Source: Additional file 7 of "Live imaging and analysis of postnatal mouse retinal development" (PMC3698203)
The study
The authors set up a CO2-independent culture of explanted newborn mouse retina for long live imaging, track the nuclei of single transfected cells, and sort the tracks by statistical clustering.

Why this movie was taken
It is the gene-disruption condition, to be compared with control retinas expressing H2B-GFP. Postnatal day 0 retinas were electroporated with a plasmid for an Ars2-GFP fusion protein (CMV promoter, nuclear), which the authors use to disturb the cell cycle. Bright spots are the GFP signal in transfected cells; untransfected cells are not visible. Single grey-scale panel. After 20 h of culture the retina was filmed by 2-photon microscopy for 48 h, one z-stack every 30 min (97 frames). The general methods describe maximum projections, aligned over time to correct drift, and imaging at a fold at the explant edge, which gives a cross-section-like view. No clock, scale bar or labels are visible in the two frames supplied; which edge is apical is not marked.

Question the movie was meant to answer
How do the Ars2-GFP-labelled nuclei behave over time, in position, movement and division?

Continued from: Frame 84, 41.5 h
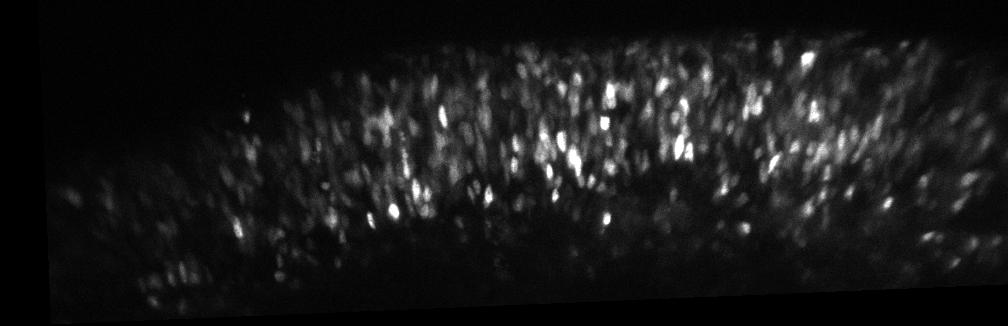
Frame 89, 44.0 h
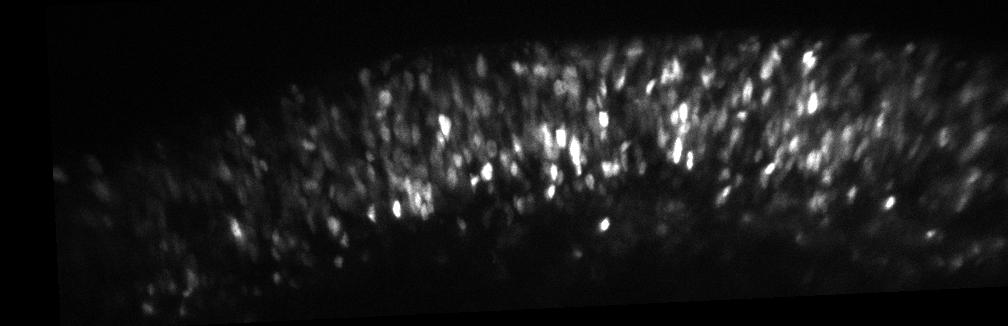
Ars2-GFP nuclei that looked joined again separate because their paths differ, and one makes a fast, directed climb. From a mid-band group, one nucleus breaks away toward the convex margin, rising mostly between 41.5 and 42.5 h and then slowing, while its elongated neighbour hardly moves. If that margin is apical, this could be motor-driven G2 migration. Release from crowding would look similar, and the nucleus never rounds up or visibly divides.

Nearer the concave edge, a nucleus appears to sink and draw out until it meets a bright one beneath it at 42.5 h. By 43.5 h it has withdrawn and become compact, showing another reversible excursion. The lower nucleus's smaller partner slips slightly away toward the concave side.

A bright nucleus already near the convex margin briefly extends toward mid-band at 42.5 h, then looks compact again, without visible daughters; an overlapping nucleus could explain the extension. The isolated cell beyond the dense band stays bright and intact, so a resident neuron now seems likelier than a dying cell.

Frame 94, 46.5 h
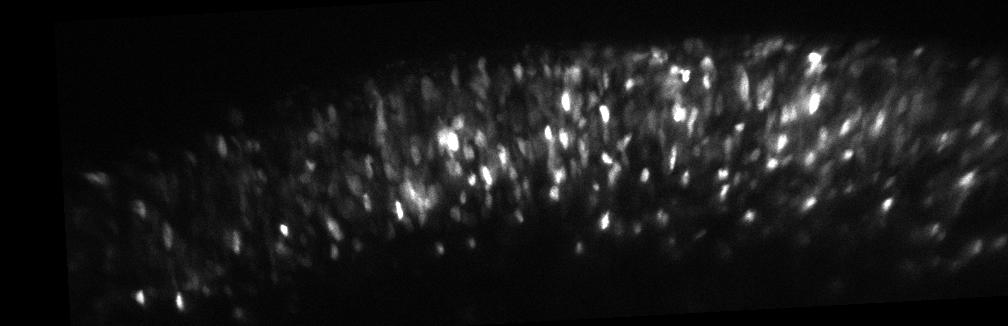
Ars2-GFP nuclei can still switch from waiting to fast travel. The long mid-band nucleus, probably the neighbour that stayed put earlier, bends against a compact nucleus at 45.0 h, sits beside it at 45.5 h, then apparently jumps toward the convex margin by 46.0 h and stops. A dim, slender body left below was probably an overlapping nucleus, because it hardly moves. Motor pulling or release from crowding could each drive the jump. The earlier climber holds its position and only narrows, so its ascent did not lead promptly to mitosis, weakening my G2 suggestion.

Nearer the convex margin, another nucleus climbs away from its neighbour by 44.5 h, pauses, then seems to meet a knot of small, bright, unequal bodies at 46.5 h. These could be overlapping nuclei, apoptotic fragments or a division; one frame cannot decide.

The isolated cell beyond the band stretches radially at 45.0 to 45.5 h but stays intact, supporting a living neuron. At one end of the retina, two cells brighten near the concave side, one below a thin strand that may be its radial process.

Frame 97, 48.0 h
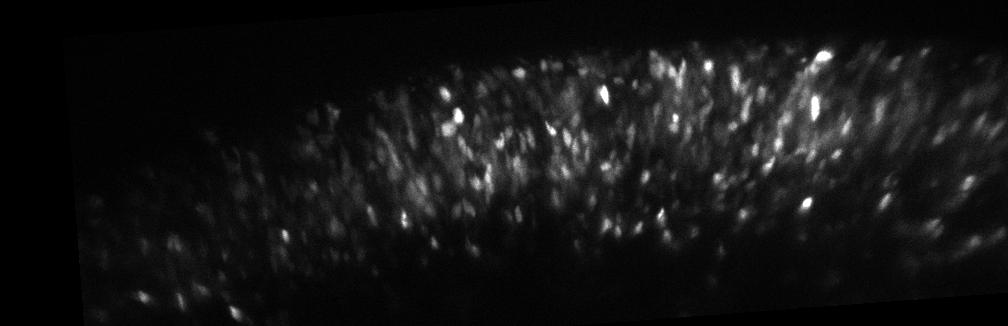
The Ars2-GFP cells end the film still crowded, and two nuclei at the convex margin may be entering mitosis or dying. On the thinner flank, a nucleus that had just climbed there is large and grainy at 47.0 h, a broad, lobed body lying across the band at 47.5 h, and almost gone by 48.0 h. A second, farther along the same margin, also broadens into clumps at 47.5 h and persists, dimmer, at 48.0 h. Broadening at this margin after a climb resembles the cell that divided at about 10.5 h, but fragmentation looks similar, and no daughters appear before the film ends.

Between 46.5 and 47.0 h the whole tissue pattern changes more than in any other half hour and dims, probably because the imaged depth shifted, so I cannot follow single nuclei safely across that step. The large, bright mid-band body appears as two nuclei by 47.0 h, the upper displaced toward the convex side, then forked at 47.5 h and touching at 48.0 h; overlap seen at a new depth would explain this. The knot of bright bodies likewise gives way to slender nuclei. Another nucleus lies obliquely along the convex margin while the one below stays put, without daughters. Only the H2B-GFP control can attribute any of this to Ars2.

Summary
In newborn retina, progenitor nuclei travel radially with the cell cycle while newborn neurons migrate to their layers, all in crowded tissue. Here Ars2-GFP marks transfected nuclei. At 0 h they form a fairly narrow, mostly dim band of radially elongated nuclei. The label brightens until about 28 h, probably through reporter accumulation, then weakens. From 8 to 29 h the tissue's convex edge moves outward and the band thickens with it.

Throughout, nuclei wait, jump, reverse and pass neighbours individually. Examples include the cluster's comings and goings (8 to 24 h), a sharp climb at 28.5 to 29 h and another jump by 46 h. Motors and crowding could both drive these trips. Most apparent pairs parted and met again, as overlapping nuclei would. One cell on the thin flank climbed to the convex margin and very probably divided there (8 to 11 h), which marks that margin as probably apical. A few cells probably died (16 to 17.5 h, 29.5 to 30.5 h, 31 to 32 h).

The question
The movie answers this partly. Position and movement are clear for individual bright nuclei: they move radially in both directions, in intermittent and often reversible trips (2, 8, 14, 29, 36.5 and 46 h). Relative to the convex edge, the population hardly shifts until about 32 h: the outermost strip holds roughly 6 to 8 per cent of the labelled signal. It then fills to about 12 per cent at 40 h and 19 per cent at 48 h, although selective dimming and a likely depth shift after 46.5 h confound the end.

Division is possible in at least one Ars2-GFP cell: a climb, a broad body across the band at 10.5 h, and two equally bright bodies from 11 h. Other marginal nuclei at 38.5 to 40 h and 47 to 47.5 h look suggestive, without separated daughters. How often these cells divide is not answered, because projection overlaps nuclei and 30 min sampling can miss much of mitosis. H2B-GFP controls also divide at the outer edge, but whether Ars2-GFP changes the rate or the movement requires comparing tracks.

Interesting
1. Some nuclei make fast climbs without visible division afterwards (28.5 to 29 h, 34 to 36.5 h, 41.5 to 46.5 h), unlike the climb at 8 to 10 h. They may be postmitotic rods, whose nuclei also make rapid, dynein-driven apical trips and slower basal returns in mouse retina (PMC8356022), or progenitors whose travel is uncoupled from mitosis. The movement is fairly certain, its meaning uncertain. Co-express H2B-mCherry with a FUCCI or Nrl reporter, filming every 5 min, then inhibit dynein or myosin.

2. Labelled nuclei fill the strip nearest the convex edge mainly after 32 h. Future photoreceptors could be settling there; selective dimming or depth change could mimic this. Confidence is low to moderate. Photoconvert concave-side nuclei, follow them, then stain for Crx, Otx2 and an apical marker.

3. Probable nuclear fragmentation occurs near the first cluster and toward the concave side (16 to 17.5 h, 29.5 to 32 h). It could be developmental death, Ars2 toxicity or phototoxicity. Confidence is moderate for death, low for cause. Use a live caspase reporter in Ars2-GFP, H2B-GFP and unimaged retinas.

